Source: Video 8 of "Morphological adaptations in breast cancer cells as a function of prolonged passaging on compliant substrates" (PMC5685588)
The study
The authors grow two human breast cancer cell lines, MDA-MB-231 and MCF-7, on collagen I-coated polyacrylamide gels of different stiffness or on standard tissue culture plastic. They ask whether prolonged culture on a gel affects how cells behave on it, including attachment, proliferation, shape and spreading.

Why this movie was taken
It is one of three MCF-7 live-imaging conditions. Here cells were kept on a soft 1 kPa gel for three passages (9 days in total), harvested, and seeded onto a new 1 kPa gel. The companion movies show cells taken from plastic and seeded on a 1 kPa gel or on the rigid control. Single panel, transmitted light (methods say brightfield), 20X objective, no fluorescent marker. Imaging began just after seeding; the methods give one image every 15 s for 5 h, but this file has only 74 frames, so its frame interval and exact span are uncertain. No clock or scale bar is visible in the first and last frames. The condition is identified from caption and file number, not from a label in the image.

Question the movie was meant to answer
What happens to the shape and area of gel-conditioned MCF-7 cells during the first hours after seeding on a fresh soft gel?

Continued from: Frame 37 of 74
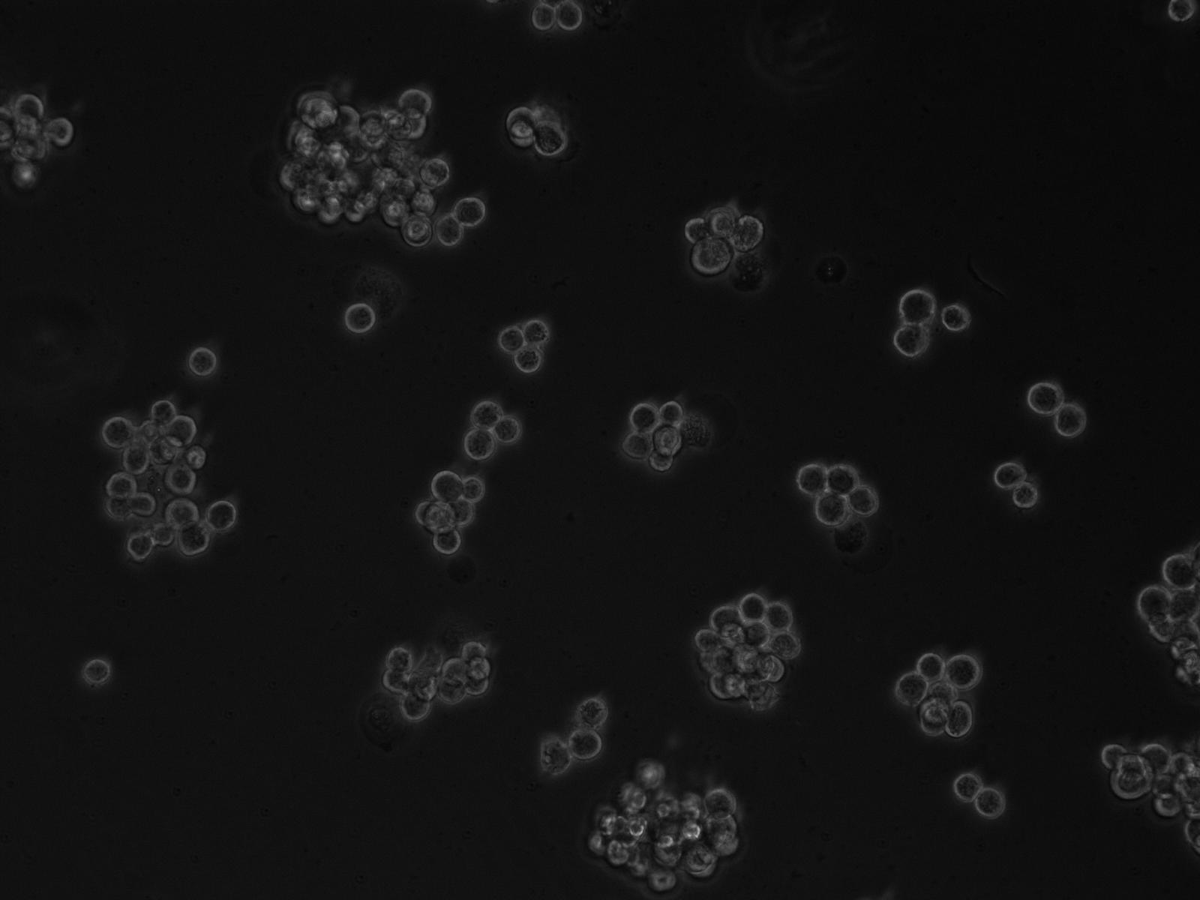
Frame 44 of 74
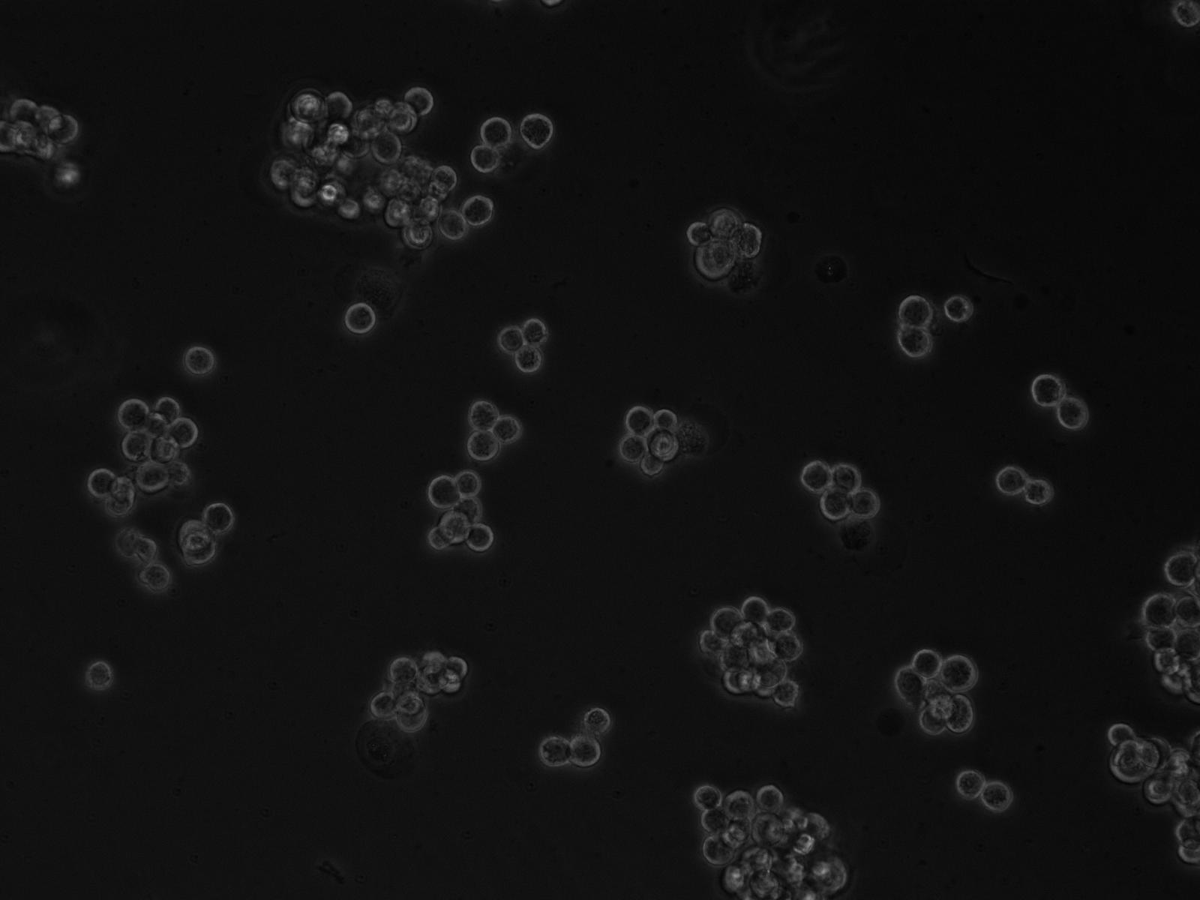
The cells are still joined only by patchy bonds, and a large group is now failing at particular junctions. The lower half of the left-hand aggregate loosens within two frames and then parts, leaving a main cluster, a two-to-three-cell stack and a small, low-contrast group. Each fragment stays together, so its own contacts outlasted the ones that broke. Flow or settling probably supplied the load, though the cell that keeps flattening at this base, with a dark thin margin at frames 38 and 39, could also have pulled.

Young contacts keep opening and closing. The right-hand trio's small cell rejoins its pair, then separates again. The clump beside the upper aggregate settles into a flat trio, whose end cell has just pulled clear. The bottom aggregate slips out of view and reappears further right, so it remains unanchored.

By contrast, the upper of the small central trios has moved less than a fifth of a cell diameter since frame 20, and its footprint has changed by only about 5%. It may be attached, but it has not spread. The ghosts of lysed cells persist beside several groups, and a new grainy one has appeared beside the trio next to the upper aggregate.

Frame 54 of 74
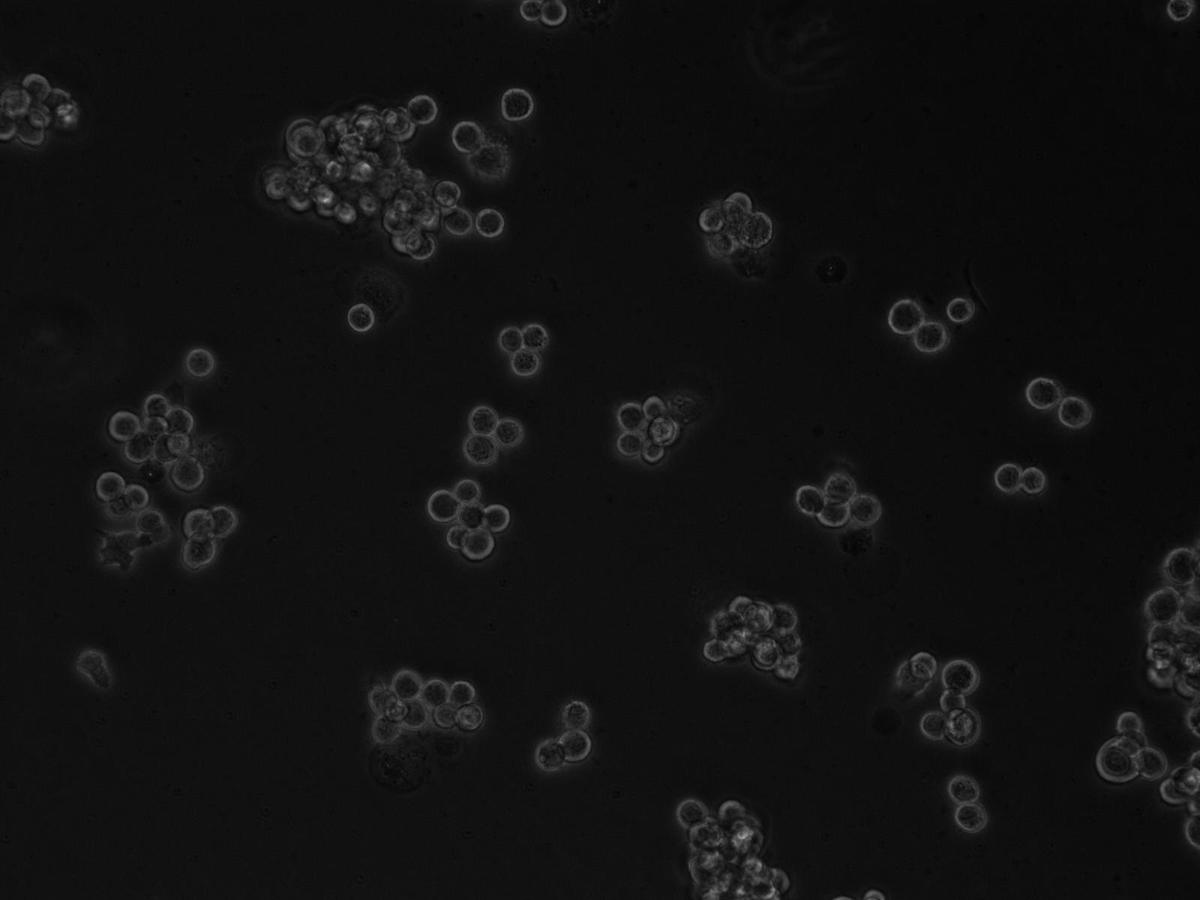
A few cells are now changing shape, though none has spread stably. The small group shed by the left-hand aggregate stretches into a low, thin sheet at frame 51, draws in, and now has an angular, star-like outline. Its thin, dark points suggest actin protrusions testing collagen through weak integrin bonds and being pulled back by actomyosin. The lone lower-left cell alternates between elongated and round and is now tapered. A pointed cell at the tail of the lower-centre aggregate loses its point too.

Lysis continues. A cell at the margin of the main left-hand cluster becomes a grainy ghost with a clear balloon at frame 45, and a second ghost appears beneath the lower-centre-left cluster. The persistent grainy discs are therefore best read as dead cells, not flattened ones.

Adhesion between living cells still dominates. The lower-centre aggregate is a broad rosette until it abruptly becomes a smaller, denser mass, so folding or rolling fits better than slow cadherin-driven compaction. The central-left group unfolds to a chain, then closes into a flat rosette, while the lower-right cluster splits into a pair and a chain.

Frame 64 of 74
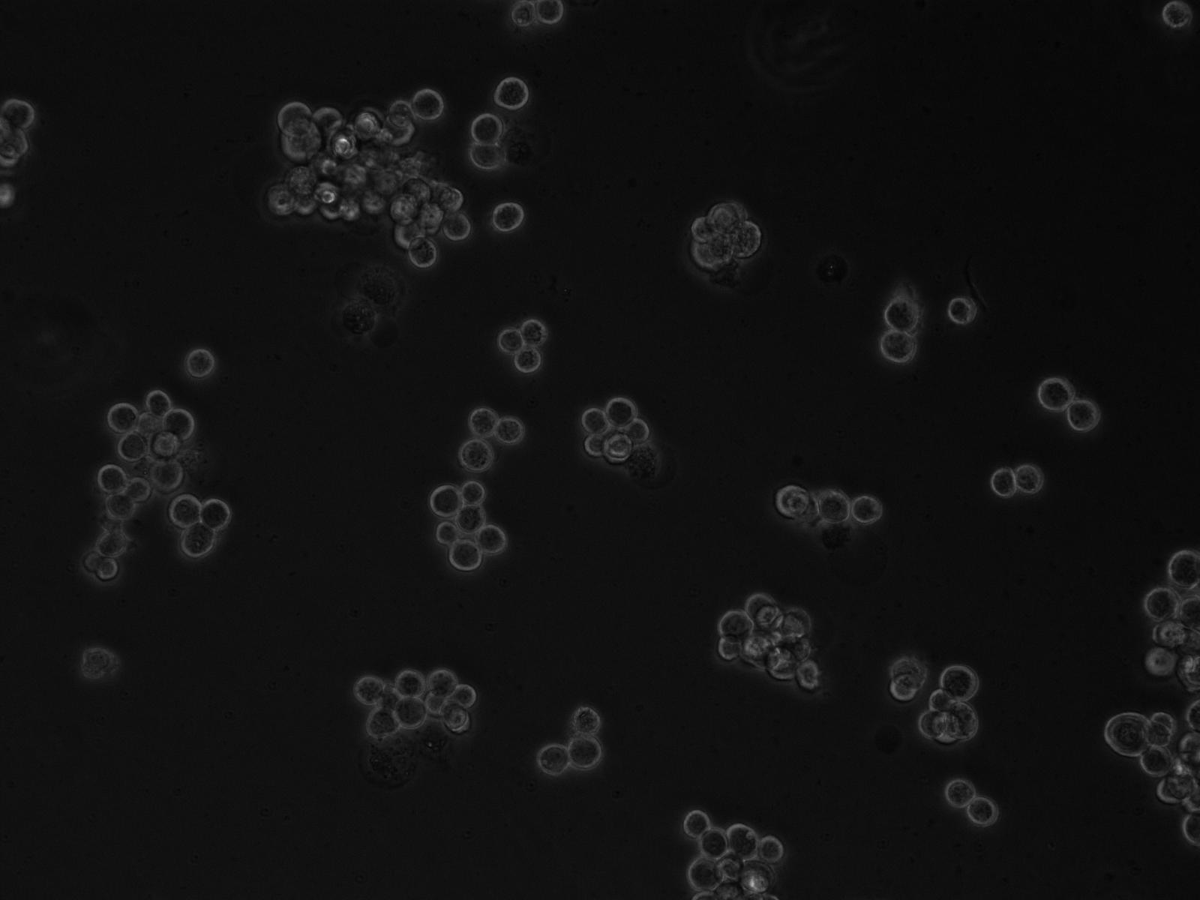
Another cell has lysed, and no living cell has spread for long. The lone cell beneath the upper aggregate is a bright sphere at frame 61. At frame 62 it bulges and loses its rim, and by frame 63 it is a wider, dark, grainy body with a smooth balloon beside it. The balloon keeps growing and fading. That sequence matches loss of membrane integrity; a flattening cell would advance a thin edge, and a change of height would blur the granules, which stay sharp. Its neighbouring disc is probably an older ghost.

Cell-cell bonds still govern the living cells. The star-like group below the left-hand aggregate is now a short tail of rounded cells lined up with the neighbouring stack, so its protrusions were withdrawn. The central group balls up around frame 55, then reopens a little to one side. A cell at the edge of the lower-centre-left cluster pulls away with a ragged margin, then rejoins.

The lower-centre aggregate opens and closes again, its tail cell hanging on by a narrow contact. The group above it stacks up, then lies out as a chain. The lone lower-left cell rounds up, then turns dim and uneven.

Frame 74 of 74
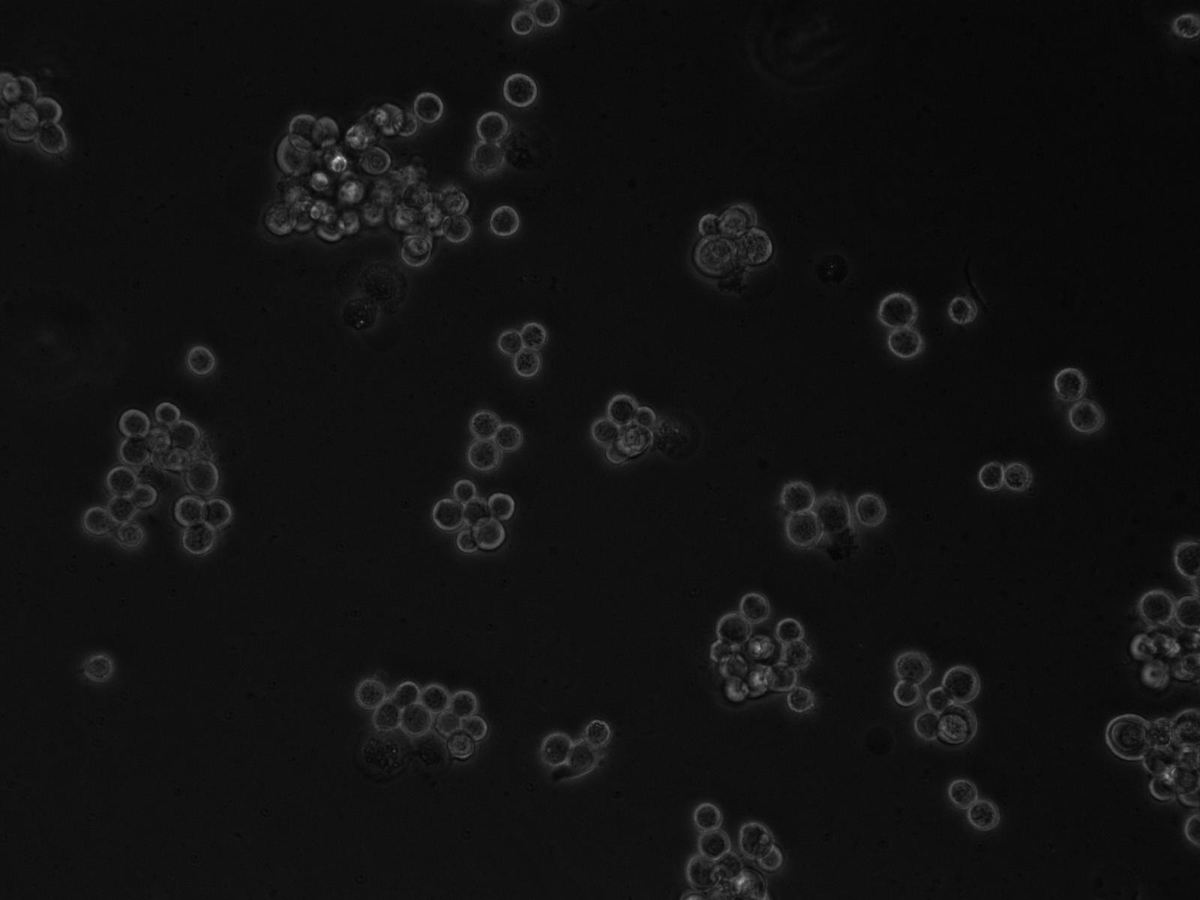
By the end, the MCF-7 cells remain mostly round and are held more by one another than by collagen, yet a late spreading attempt is under way. One cell of the lower-centre trio is round at frame 71; from frame 72 it pushes out a thin, curved, dark-tipped lamella and is still flattened beside two round partners. This is probably actin protrusion supported by new integrin bonds, and the film stops before showing whether it holds. A middle cell of the right-central group also looks lower and less refractile.

Stacked contacts are still hinging open: the doublet in the right-central chain drops into two cells in plane, the lower-right stack opens beside its neighbour, and the left-hand aggregate's tail spreads into a flatter cluster. These groups rearrange, probably through settling and flow, while most individual cells stay spherical. The upper of the small central trios keeps the same footprint.

The lone lower-left cell stretches and dims at frame 71, then regains a round rim. The lysed cell beneath the upper aggregate remains a grainy ghost, its balloon now wide and almost invisible.

Stable spreading is therefore unproven. Soft-gel compliance probably limits adhesion, but this movie alone cannot show what nine days of conditioning changed.

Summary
After harvest, MCF-7 cells must shift from cortical tension and cell-cell bonding to integrin grip on collagen. Times are frame numbers; if the file spans 5 h, one frame is about 4 min. At frame 1 nearly all cells are round, in pairs, chains and stacked aggregates. Through about frame 12, flow and settling bring cells together; probable E-cadherin contacts capture some but lose others. Stacks then open, fold and reopen while most cells stay round. By frame 44 the left-hand aggregate has parted at particular junctions, and a large bottom aggregate has moved in and out, so even big masses are unanchored. Small central trios hold nearly the same place, suggesting some attachment. A few cells truly spread, but briefly: the lower cell of the right-hand pair flattens from frame 8 to 15 and then rounds up, cells at the base of the left-hand aggregate do so repeatedly (frames 29, 51, 54), and one lower-centre cell is flattening at frames 72 to 74. From frame 20 on, at least seven cells abruptly swell, lose their bright rim and become grainy ghosts, often with a clear balloon (frames 20, 25, 26, 32, 36, 45 and 62); they have probably lysed. Most cells finish round and joined to neighbours.

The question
The movie answers it for most cells. Gel-conditioned MCF-7 cells keep a rounded shape and show little gain in area: the upper small central trio has the same footprint at frames 20 and 74 to within a few percent, and total cell cover of the inner field stays at about 21 to 24% of its area. A minority spread and retract; frames 12 and 16 of the right-hand pair, and 71 and 74 of the lower-centre trio, show this best. The grainy discs must not be counted as spread cells, because they form by sudden swelling of round ones. In the companion movie on plastic, a followed round cell became a polygon and more than doubled its area. Plastic-derived cells on a 1 kPa gel also stay mostly round and clustered, so roundness here need not come from conditioning.

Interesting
1. Lysis is a repeated event. Swelling with giant clear vesicles accompanies necrotic membrane failure in other tumour cells (PMC3083409), and loss of anchorage can cause non-apoptotic death, including necrosis, in another mammary line (PMC4669778). I am fairly confident of lysis but not of its cause; harvest damage, poor anchorage and imaging stress are all possible. Similar grainy bodies appear in the movie of plastic-derived cells on soft gel, so conditioning need not be responsible. Propidium iodide with a caspase inhibitor, and an unilluminated control, would test this.

2. Spreading is quick, local and reversible, and the spread cell stays joined to round neighbours. Weak adhesions on a yielding gel, pulled off by contraction, would explain it. Confidence is moderate. Paxillin imaging with traction measurement, or mild myosin inhibition, would decide.

3. Some profiles appear nested, as in a large cell at the lower right edge (frames 30 to 54) and in the upper-right group at frames 44 and 74. MCF-7 cells form homotypic cell-in-cell structures (PMC6002405), and entosis can start after detachment (PMC12524069). Confidence is low: a similar profile below the left-hand aggregate at frame 44 later opened, so it was stacking. Two-colour cell mixing with z-stacks and ROCK inhibition would separate them.

